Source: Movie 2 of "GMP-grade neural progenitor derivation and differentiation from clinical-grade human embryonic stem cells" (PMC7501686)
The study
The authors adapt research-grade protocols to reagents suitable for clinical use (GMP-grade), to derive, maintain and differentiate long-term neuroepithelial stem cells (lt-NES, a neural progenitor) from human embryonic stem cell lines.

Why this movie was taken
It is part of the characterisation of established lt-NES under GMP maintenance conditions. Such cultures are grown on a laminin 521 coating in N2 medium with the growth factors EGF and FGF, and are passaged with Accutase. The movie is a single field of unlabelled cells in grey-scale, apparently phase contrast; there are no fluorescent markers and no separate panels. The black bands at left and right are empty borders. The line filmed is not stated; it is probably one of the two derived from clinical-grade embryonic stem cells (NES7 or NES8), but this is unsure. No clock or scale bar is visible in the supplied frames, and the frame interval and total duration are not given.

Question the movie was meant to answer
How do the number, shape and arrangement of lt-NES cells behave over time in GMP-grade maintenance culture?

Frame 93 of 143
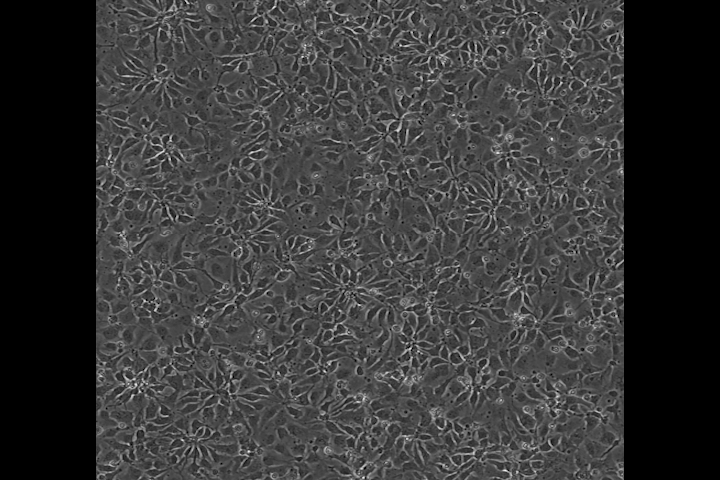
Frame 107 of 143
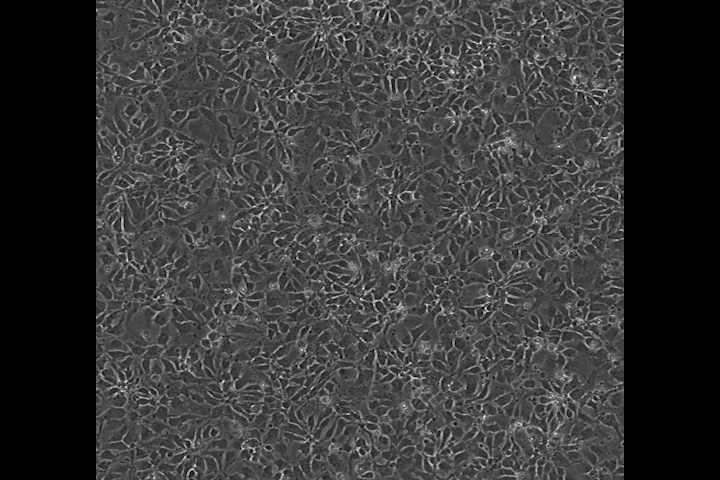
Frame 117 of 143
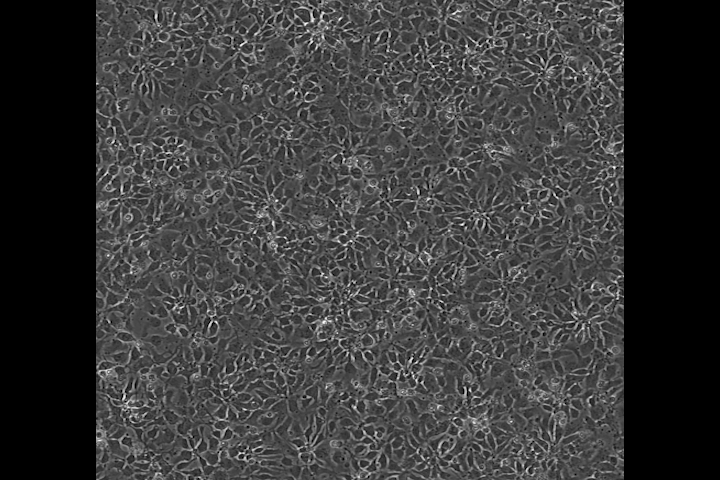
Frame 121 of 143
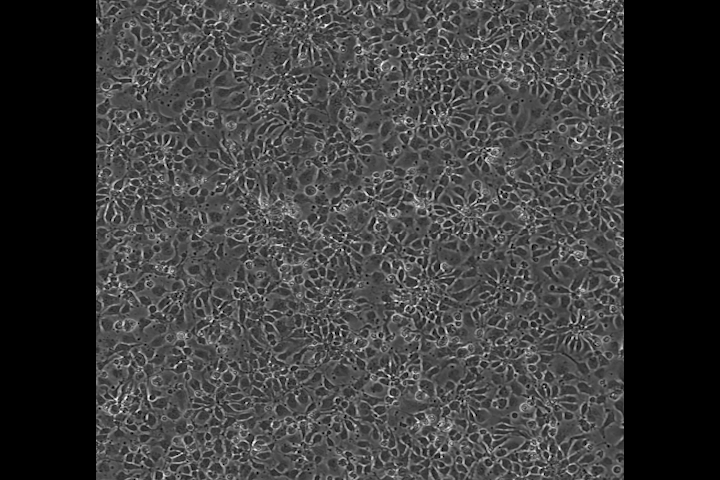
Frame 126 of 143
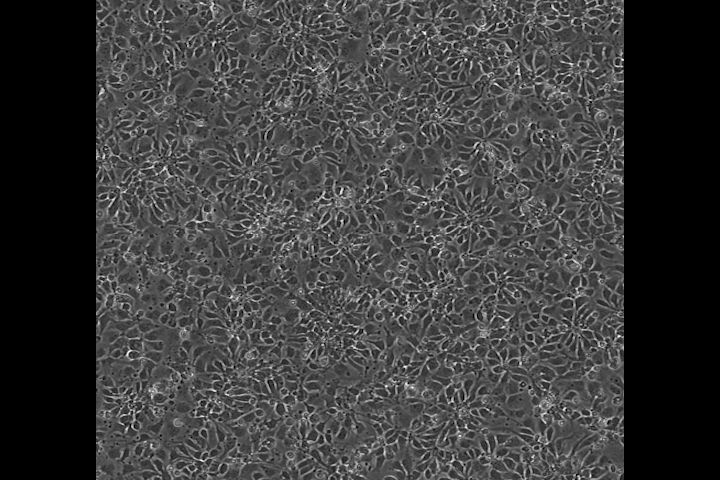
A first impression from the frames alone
Rosette-like foci outlast the arrangement of cells around them. Seen: several foci stay in nearly the same place across many separate pictures while the surrounding cells change in number, length and evenness. The right-of-centre array has an even ring of slender cells at frame 131, is lopsided at 136 and is still centred at 141. Continuity from about frame 81-89 onward looks good. The earlier link back to frame 59 is weaker, because the field jumps and neighbours are reshuffled between 59 and 81. Inference: the focus may be a durable structure, such as a shared junctional belt, a lumen or a matrix deposit, that cells join and leave. Rosettes with apical ZO-1 are known in other lt-NES lines, but individual cell exchange cannot be traced here.

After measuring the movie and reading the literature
One rosette centre outlasts its visible cell pattern
In one dish of human neural stem cells photographed every two hours, a single flower-like ring of cells kept a recognisable, slowly shifting centre for at least 22 hours while the pattern of cells around followed centres was lost within about eight, but the other rings tracked lasted 14 hours or less and whether any cells joined or left cannot be seen.

What cannot be settled comes first: this movie cannot show whether cells join or leave a rosette, nor what holds its centre. That needs labelled cells, a junction reporter and pictures every few minutes.

Neural progenitors of this kind form rosettes, slender cells pointing toward a shared centre. The first reader saw several centres stay put while the cells around them changed.

The 143 frames contain only 30 different pictures, two hours apart according to the supplement. I registered them and scored how strongly outlines point toward each place, with mirrored, tangential and scrambled patterns as controls. Early on, radial patterns are no commoner or longer-lived than chance. From about frame 64 they are real and hold place better than mirrored ones. Tracks of at least eight hours occur from 40 of 369 radial starts and from none of 450 control starts. They reduce to 17 distinct foci, or five or fewer with a stricter threshold.

Long life is the exception. Only one of the 17 passes 14 hours: the right-of-centre focus. It is strictly tracked from 88 to 141, about 22 hours, and more weakly from 64, about 32 hours. It is the most persistent place in the field, in 13 of 14 pictures where scrambled sets reach at most 8. Its ring fills from four or five sectors to eight, then turns lopsided at 136 and more so at 141. It drifts about 23 pixels, so it is not simply pinned to the dish. The group below centre lasts from 83 to 117; the lower-left group weakens after 112, though it lies at the edge.

The cell pattern around five strict tracks is weakly recognisable two to four hours later and not by eight; the same test easily recognises early sparse cells. So, for these centres, the focus outlasts the visible arrangement. It does not follow that cells are exchanged. Ziv and colleagues found that cell bodies inside stable rosettes can move 120 micrometres per hour, enough to scramble a ring whose members never let go. The paper's fixed cells have ZO-1 at rosette centres, making a shared junctional centre the natural but untested reading.

The paper says only that the cells retain a rosette-like morphology. Stable rosettes with mobile cells over four hours, and apical centres imaged for twelve, are already in print. What remains is one longer example in maintained cells: a modest extension.

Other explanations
1. True exchange of cells at a lasting centre: about 20% as an important contributor, compatible with the main account. For: the right-of-centre ring fills from 4-5 to 8 sectors. Against: division or spreading gives the same; no cell could be followed, and the weak 2-4 h memory fits partly retained cells as well.
2. New foci forming near old positions: about 15% for the right-of-centre focus from 93; more for 64-88, where z is 2.6-3.8 and the place shifts ~20 px, and for the other two named groups late on. Against: unbroken tracking in 11-16 intervals, controls never beyond 3 at z>=2.5.
3. Matrix deposit or debris fixed to the dish: about 5%. Against: net drift ~23 px after registration and no mark seen in the crops. Not tested with a matrix stain.
4. Chance order or eye-picking: about 2% for the right-of-centre focus (13 of 14 pictures vs at most 8 in 200 rolled sets); likely for many short-lived peaks, since mirrored fields also give peaks.

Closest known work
Nearest: PMC4608579 (opened in passages), Ziv 2015: hESC-derived cortical rosettes with stable outlines over a 4 h movie and fast radial motion inside. Same: stable rosette, mobile cells. Differs: cell type and 4 h duration. Left as new: one lt-NES rosette centre followed for ~22 h (perhaps 32 h), and the measured contrast with the loss of cell pattern by 8 h.
PMC7593581 (opened in passages), Townshend 2020: live Lifeact/PODXL foci form within 6 h and are imaged for 12 h. Same: apical centre organises radial cells. Differs: formation from cut colonies, labelled lumen.
PMC3260177 (opened in passages), Falk 2012: lt-NES lines with rosette-like growth and luminal ZO-1; no dynamics in passages read.
PMC10448396 (opened in passages): review of rosette self-organisation; no lifetime found.
PMC3651093, PMC10806250: search lists only, not opened.

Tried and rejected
Very loose tracking (z>=2, one gap allowed) gave 10-14 interval paths for all three named foci, but time-shuffled pictures gave >=8 intervals in 10% of starts and median steps sat at the 8 px limit, so it was dropped. Peak counts alone were dropped: early frames match chance. The first lower-left track was cut by the edge exclusion and re-measured. Patch matching on followed foci barely beat mismatch (0.17 vs 0.155), so individual cells cannot be followed. The first report said consecutive pictures match 'hardly better' than unrelated ones; a better ring test with controls shows a weak but real memory at 2-4 h, and this is corrected.

